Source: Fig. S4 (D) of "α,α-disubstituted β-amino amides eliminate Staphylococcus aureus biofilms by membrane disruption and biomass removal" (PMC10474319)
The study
The authors grow S. aureus biofilms and test how α,α-disubstituted β-amino amides, compared with chlorhexidine and penicillin G, act on the bacteria and on the biofilm as a whole.

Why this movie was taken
It is the penicillin G (control antibiotic) run of a treatment flow cell series that also includes medium only, compound A3 and chlorhexidine. Biofilm of S. aureus AH2547, which expresses GFP (green), was grown on a glass coupon in a CDC reactor, stained with calcein red-orange (red, RFP channel), and filmed by confocal microscopy under flow: full-strength TSB medium for 3 min, then 400 µM penicillin G for 3 h. Calcein is a small dye and GFP a large protein, both reporting on whether cells keep their contents; bright field (Bf) shows biofilm as dark material independent of fluorescence. The title card reads "Pen G 400 µM, 180 min, GFP-RFP-Bf channels"; the file ends with a credit card. Panel arrangement, frame interval and movie scale are not stated; z-step 10 µm.

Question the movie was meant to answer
Do the biofilm's fluorescence and its visible biomass change during penicillin G exposure under flow, and if so how and when?

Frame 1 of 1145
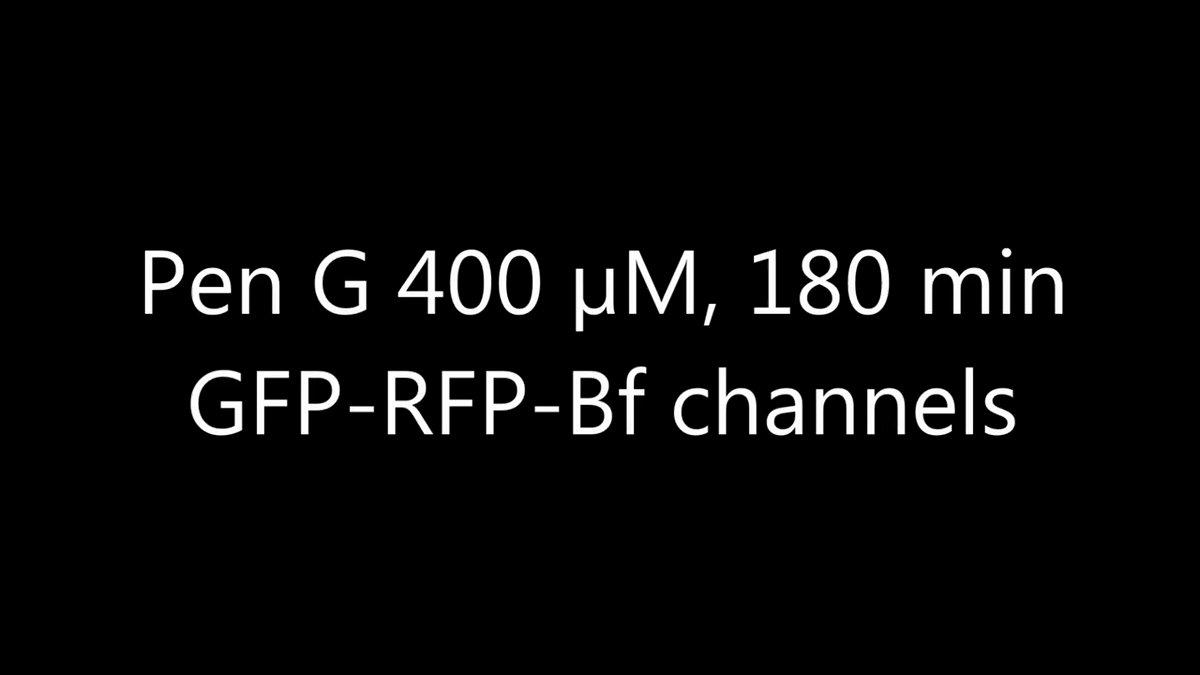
A Staphylococcus aureus biofilm is a packed community of cocci held to a surface by a self-made matrix, which in this species typically combines polysaccharide, proteins and extracellular DNA. Each cell resists its own turgor with a thick peptidoglycan wall that it must keep building and remodelling in order to grow and divide. Penicillin G acylates the penicillin-binding proteins that cross-link this wall, so it harms mainly cells that are making new wall; autolysins may then open the weakened wall and the membrane fails. Biofilm cells, many of them slow-growing, often tolerate such drugs, and a strain carrying β-lactamase could also destroy this one.

The two fluorors test the envelope differently: small calcein could escape through modest membrane damage, whereas GFP should need a larger breach or lysis. Either could also fade by bleaching, and GFP could be replenished by synthesis. Bright field asks separately whether the biomass stays attached, since dead cells can remain glued in matrix. Fresh TSB could support growth, and so sensitise cells to the drug.

The biofilm is not yet visible: this frame is only the title card naming 400 µM penicillin G for 180 min, so its starting state remains unknown.

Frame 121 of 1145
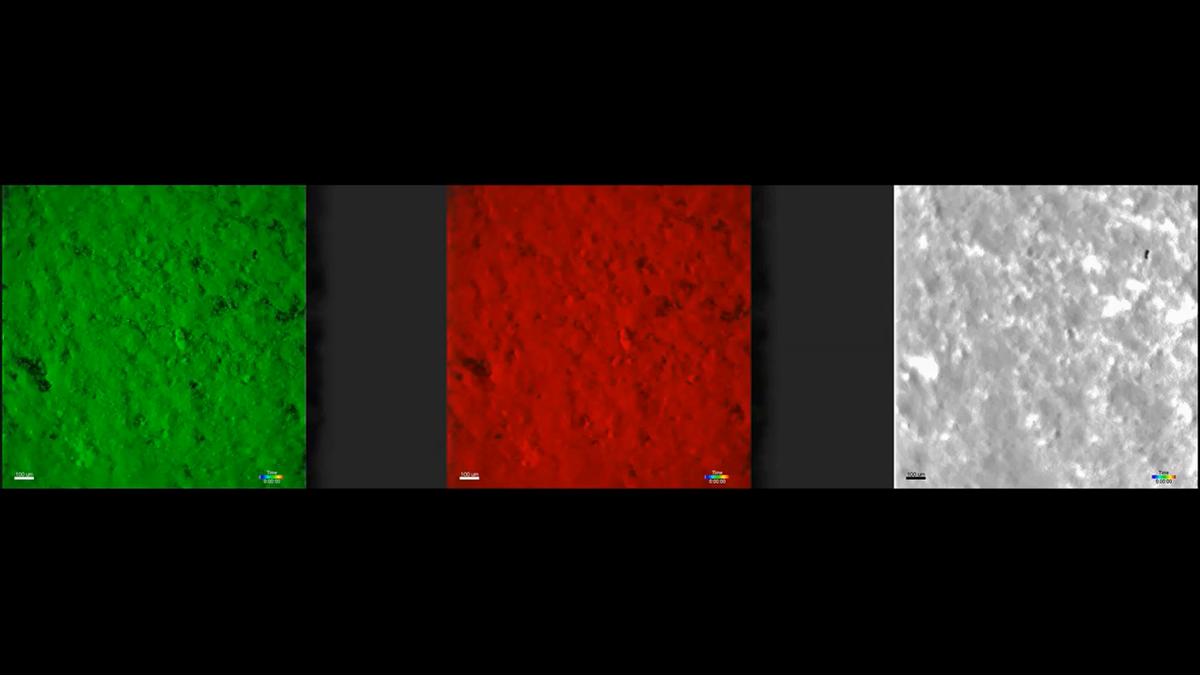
The biofilm now comes into view at its starting point: a nearly continuous lawn of S. aureus whose cells hold both GFP and calcein across the field. With the clock apparently at zero, this should be the TSB phase, before penicillin G arrives, so it serves as the baseline rather than a drug response.

The two fluorors share the same uneven landscape, and their darkest patches coincide with the brightest gaps in bright field. These are therefore probably thin or bare places in the biofilm, not cells that have lost their contents. The thicker, light-blocking clusters between them are probably where nutrients and oxygen run short and cells grow slowly, which in other biofilms favours tolerance to β-lactams.

At this scale (100 µm bar) single cocci of about 1 µm are not resolved, so scattered dead cells could go unnoticed. Existing gaps must not later be counted as drug-induced loss.

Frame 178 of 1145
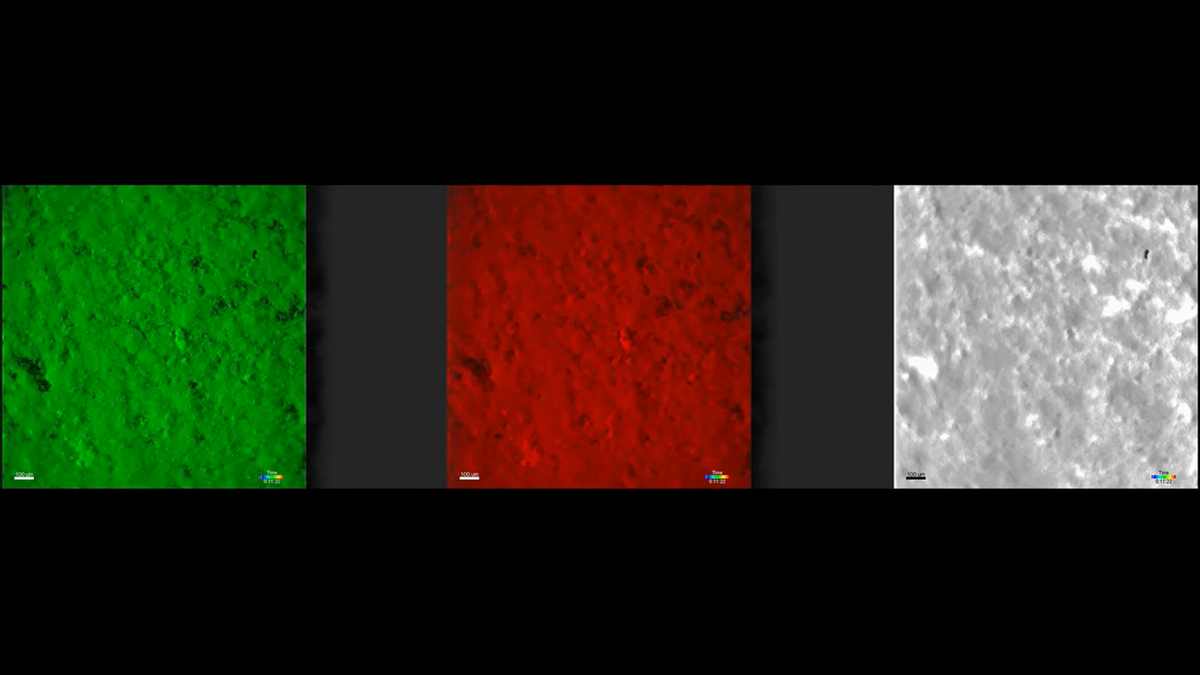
The biofilm is losing calcein signal slowly while keeping its GFP and its mass. The clock now reads about 11 min, so penicillin G has nominally been flowing for roughly 8 min, less any delay in reaching the coupon; in the companion A3 run the faster calcein loss begins only near 9 to 10 min, so real exposure here may be short. Net of background, calcein is down by about a tenth, with no step when the drug should arrive, and GFP is unchanged. A few compact clusters keep strong calcein and now stand out from the lawn.

Widespread lysis is unlikely, since bright-field clumps and gaps also stay in place. Penicillin usually needs cells to go on building faulty wall before they burst, probably longer than these few minutes in slow-growing biofilm. The single medium-only biofilm also loses calcein over the same minutes (about 6%), so most of the early fading probably does not need the drug: bleaching, or slow leakage or export of dye into the flow, is likelier than wall failure. The fading is stronger toward the field margins, one edge in particular. Stronger marginal fading also develops in the medium-only run, which favours an optical cause over a local drug effect.

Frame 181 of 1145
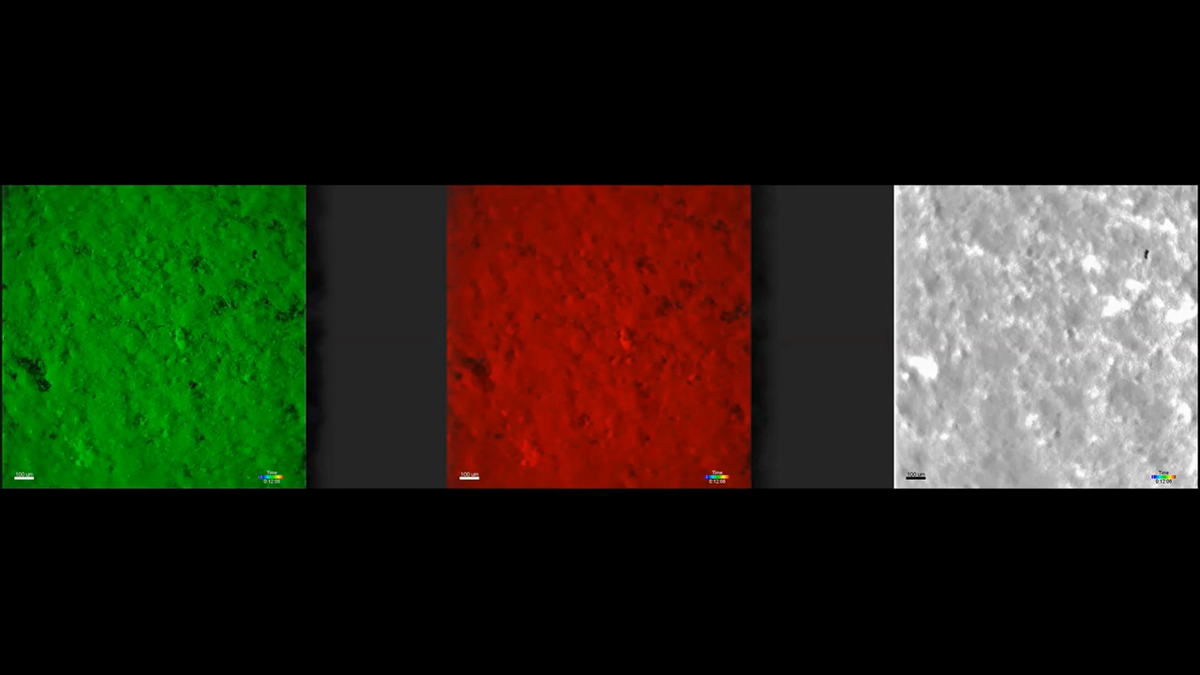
The biofilm did not visibly change in these roughly 45 seconds, now about 12 min on the clock. GFP and calcein keep the same pattern, any difference in calcein is no larger than the flicker between neighbouring frames, and the bright-field clumps and gaps stay where they were.

The drug has therefore triggered no abrupt mass leakage or detachment, as a fast, direct attack on membranes might. That fits penicillin G's indirect route: even where it has already bound its targets, a cell must keep growing against a poorly cross-linked wall before it fails. A molecule this small could probably diffuse through tens of micrometres of biofilm within minutes, so slow growth or β-lactamase may matter more than delayed entry, but the frames cannot show where the drug is. Intact fluorescence also does not prove that cells can still divide.

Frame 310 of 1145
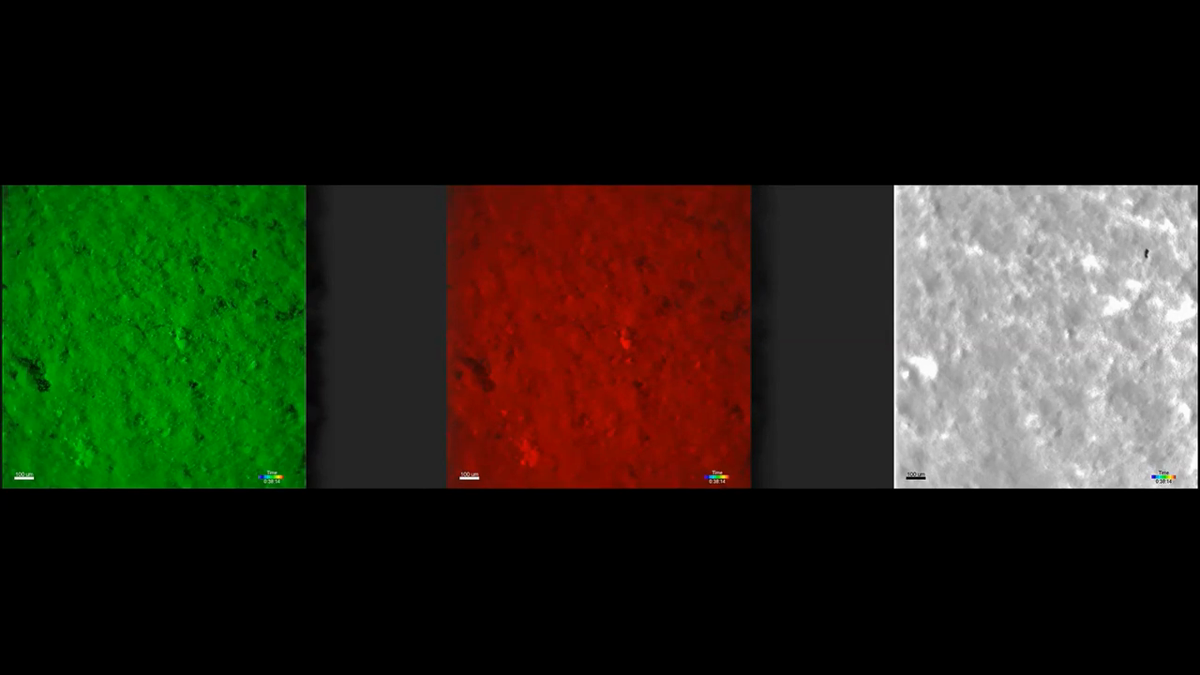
The biofilm keeps its GFP and its mass through about 35 minutes of penicillin G (clock about 38 min), while calcein goes on fading gradually. Net of background, the lawn has lost about a quarter of its calcein but only about 2% of its GFP, and the compact calcein-rich clusters hold their signal. Widespread lysis should have cost the lawn GFP as well, so most cells probably still hold their large proteins. The medium-only biofilm has lost about a fifth of its calcein and 3% of its GFP by now, also with more calcein fading at the margins, so little of this change can be credited to penicillin.

Bright field points the other way from detachment: the brightest gaps have shrunk from about 5% to 3% of the field, and the texture between clumps is smoother. Cells may still be adding mass in fresh TSB, either tolerating the drug or swelling without completing division, as β-lactam-treated staphylococci can. Growth would also dilute calcein, which cells cannot make, while new synthesis sustains GFP; this joins bleaching and slow leakage as an explanation. Because fine detail softens too, a slight focus shift could mimic this infilling, so growth remains tentative.

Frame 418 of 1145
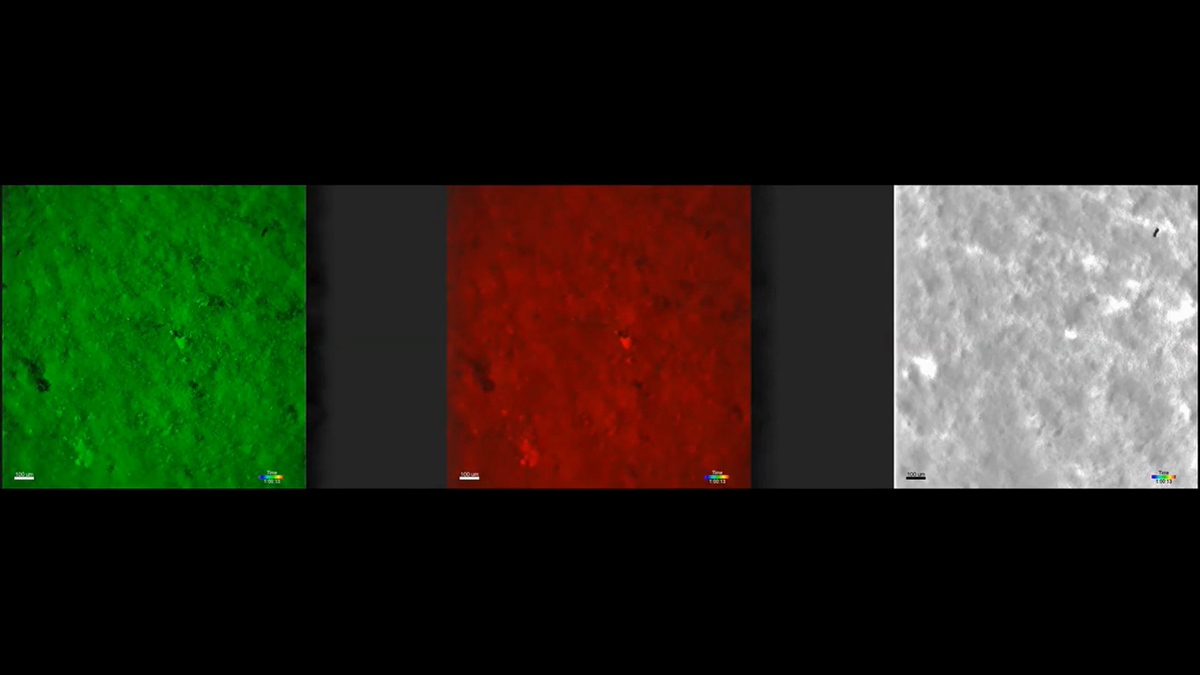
The biofilm lets go of a small piece while most of the lawn stays attached, about 57 minutes into nominal penicillin G exposure. Beside a compact calcein-rich cluster, an opening about 20 to 30 µm across widens to roughly 60 by 45 µm within about a minute, at 57 to 58 min on the clock. GFP and calcein are both lost there and bright field clears, while a dark clump swings away from the rim and moves off over the lawn, with GFP specks at the same place: cells and matrix left together rather than leaking in place. Its path probably marks the flow direction. Drug-weakened cells or loosened matrix could explain this, but so could shear: a loose particle elsewhere shifts at about the same time, and untreated biofilms also shed.

Elsewhere, older gaps continue to narrow, the large one near the edge in GFP too, which suits continued growth or swelling, though focus drift is still possible. Calcein is down by about a third, and GFP has begun to slip, about a tenth below its start. The medium-only lawn has lost about a quarter and 5%, so the GFP loss here is only slightly greater, with no collapse to suggest mass lysis.

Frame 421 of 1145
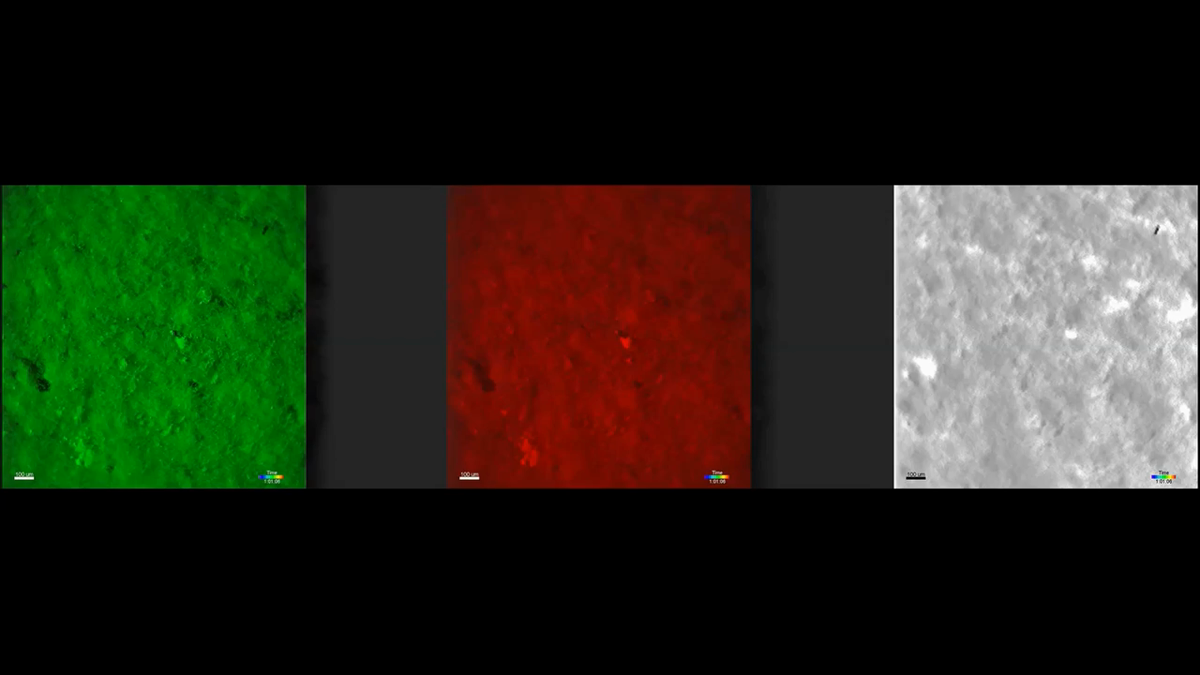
The biofilm did not visibly change over these roughly 50 seconds, up to about 1 h 1 min on the clock. The gap opened by the recent detachment keeps its size in GFP, calcein and bright field, so the loss was a discrete local failure rather than the start of a peeling front, at least on this timescale. The matrix around it evidently still holds against the flow.

The calcein-rich cluster bordering the gap also stays attached and keeps its dye, although losing its neighbours has probably exposed it more directly to drug and shear. That argues against rapid leakage there, but it cannot tell tolerant, slow-growing cells from cells that are already inhibited and still intact. Small differences in calcein across the rest of the lawn are within frame-to-frame flicker, and the small dark particle that shifts again in bright field looks like loosely held material moved by the flow.

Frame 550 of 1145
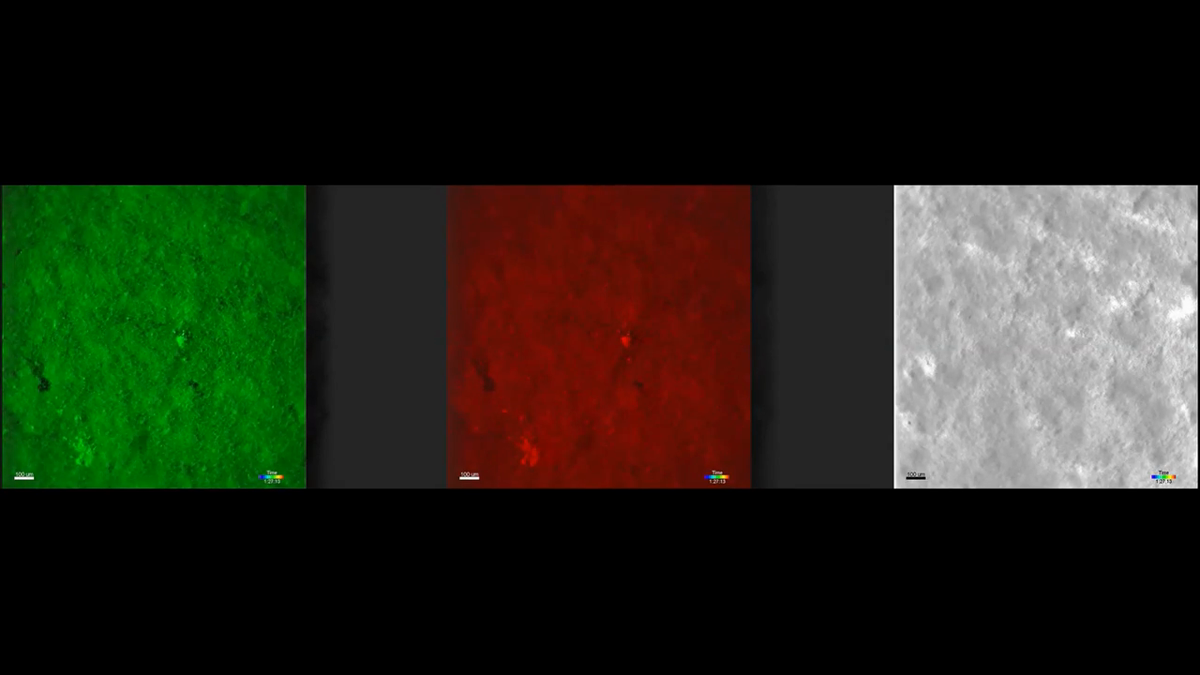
The biofilm stays attached but is no longer a static sheet, about 84 minutes into nominal penicillin G exposure (clock about 1 h 27 min). Its gaps keep closing in bright field, including the opening left by the earlier detachment, and the older edge gap narrows in GFP as well. At the same time the lawn has crept about 6 to 12 µm since the start, the way the earlier fragment left and farther in some regions than others, and its fine texture is being rearranged. The medium-only lawn barely moves and keeps its texture over this period. Uneven creep is not simple stage drift; it suggests the matrix or its grip on the glass is yielding to shear. Gap closure could therefore reflect sliding or spreading as well as growth or drug-induced swelling, and swelling could occur even in cells that can no longer divide.

GFP is now about a fifth below its start, against about a tenth in medium only, and calcein nearly half down, against about a third. Some leakage or loss of cells may thus add to bleaching and dilution, although one control with a different starting lawn cannot prove it, and softer focus could contribute. GFP looks finely speckled, the compact clusters still hold calcein, and nothing resembles mass lysis. The loose dark particle drifts out of view.

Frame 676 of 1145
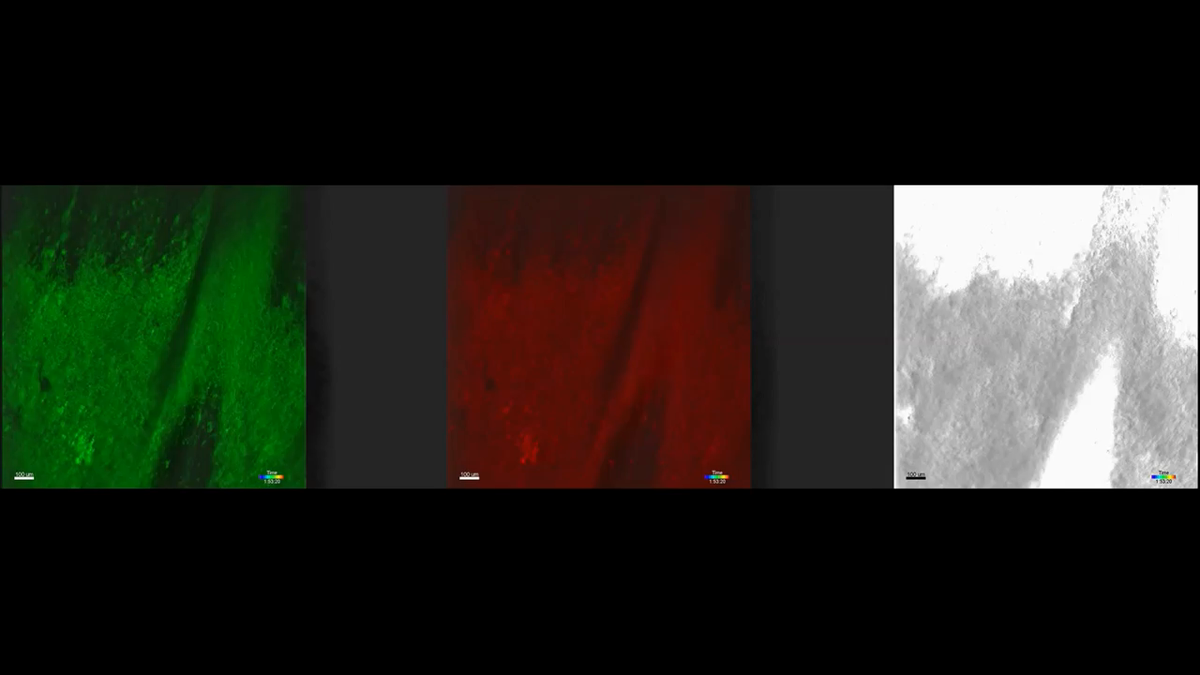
The biofilm is now failing as a sheet: its attachment gives way while the remaining lawn keeps both GFP and calcein. From about 1 h 35 min, flow-aligned dark bands cross both fluorescence channels, but they shift within half a minute, pass over the central cluster without displacing it and have little counterpart in bright field. They are probably shadows of loose strands overhead rather than folds. From about 1 h 41 min one band persists and widens, more likely a truly lifted strip.

Bright field opens at one edge near 1 h 38 min, and the openings merge across that edge by about 1 h 47 min. The central calcein-rich cluster fails separately: it stretches along the flow from about 90 to 165 µm by 1 h 45 min, a hole opens beside it, and it is drawn into a streak and gone by about 1 h 52 min. A second wedge opens from the opposite edge near 1 h 50 min, leaving a smooth flap between; about 30% of the field is now cleared.

Stretching before rupture shows that matrix still binds the cells as they leave, so this is adhesive and cohesive failure rather than mass lysis; GFP specks suggest a thin residue. The medium-only lawn is intact at this time, so growth in TSB under flow did not suffice there. Penicillin-weakened cells or autolysis could loosen the base, but one control, from a less patchy start, does not settle the cause.

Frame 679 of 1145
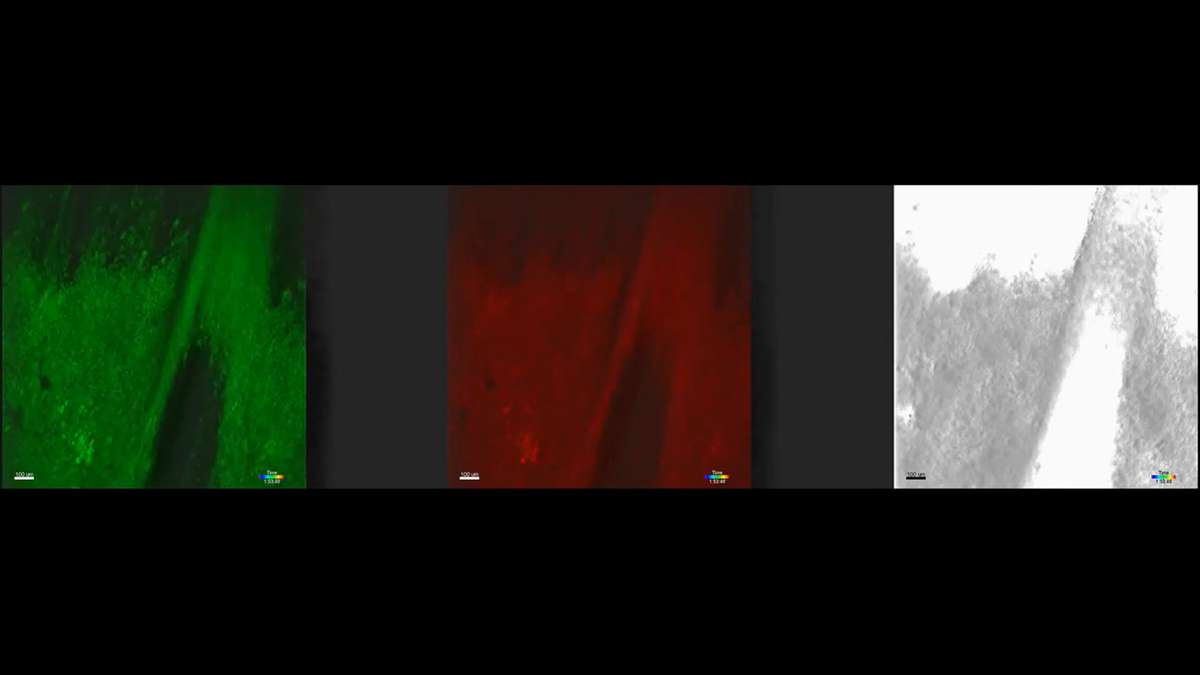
The biofilm tears further within about half a minute (clock just under 1 h 54 min), so this step is mechanical failure rather than gradual killing. The second wedge widens and lengthens toward the first opening, leaving a thin, fraying neck, and GFP and calcein darken along with the clearing in bright field. The loosened flap swings sideways against the neighbouring lawn: the notch between them closes, and a smooth ridge carrying both fluorors replaces much of the dark fold. The flap is probably rolling or doubling over, which could brighten it simply by stacking cells, so the ridge is not evidence of new GFP synthesis.

The flap moves as a coherent piece and keeps its fluorescence, so its matrix still binds cells that largely retain their contents, while its grip on the glass has failed. Lifted edges probably catch more flow and drive the tear onward. The lawn on either side stays attached, so adhesion is uneven. None of this shows whether penicillin caused the weakening.

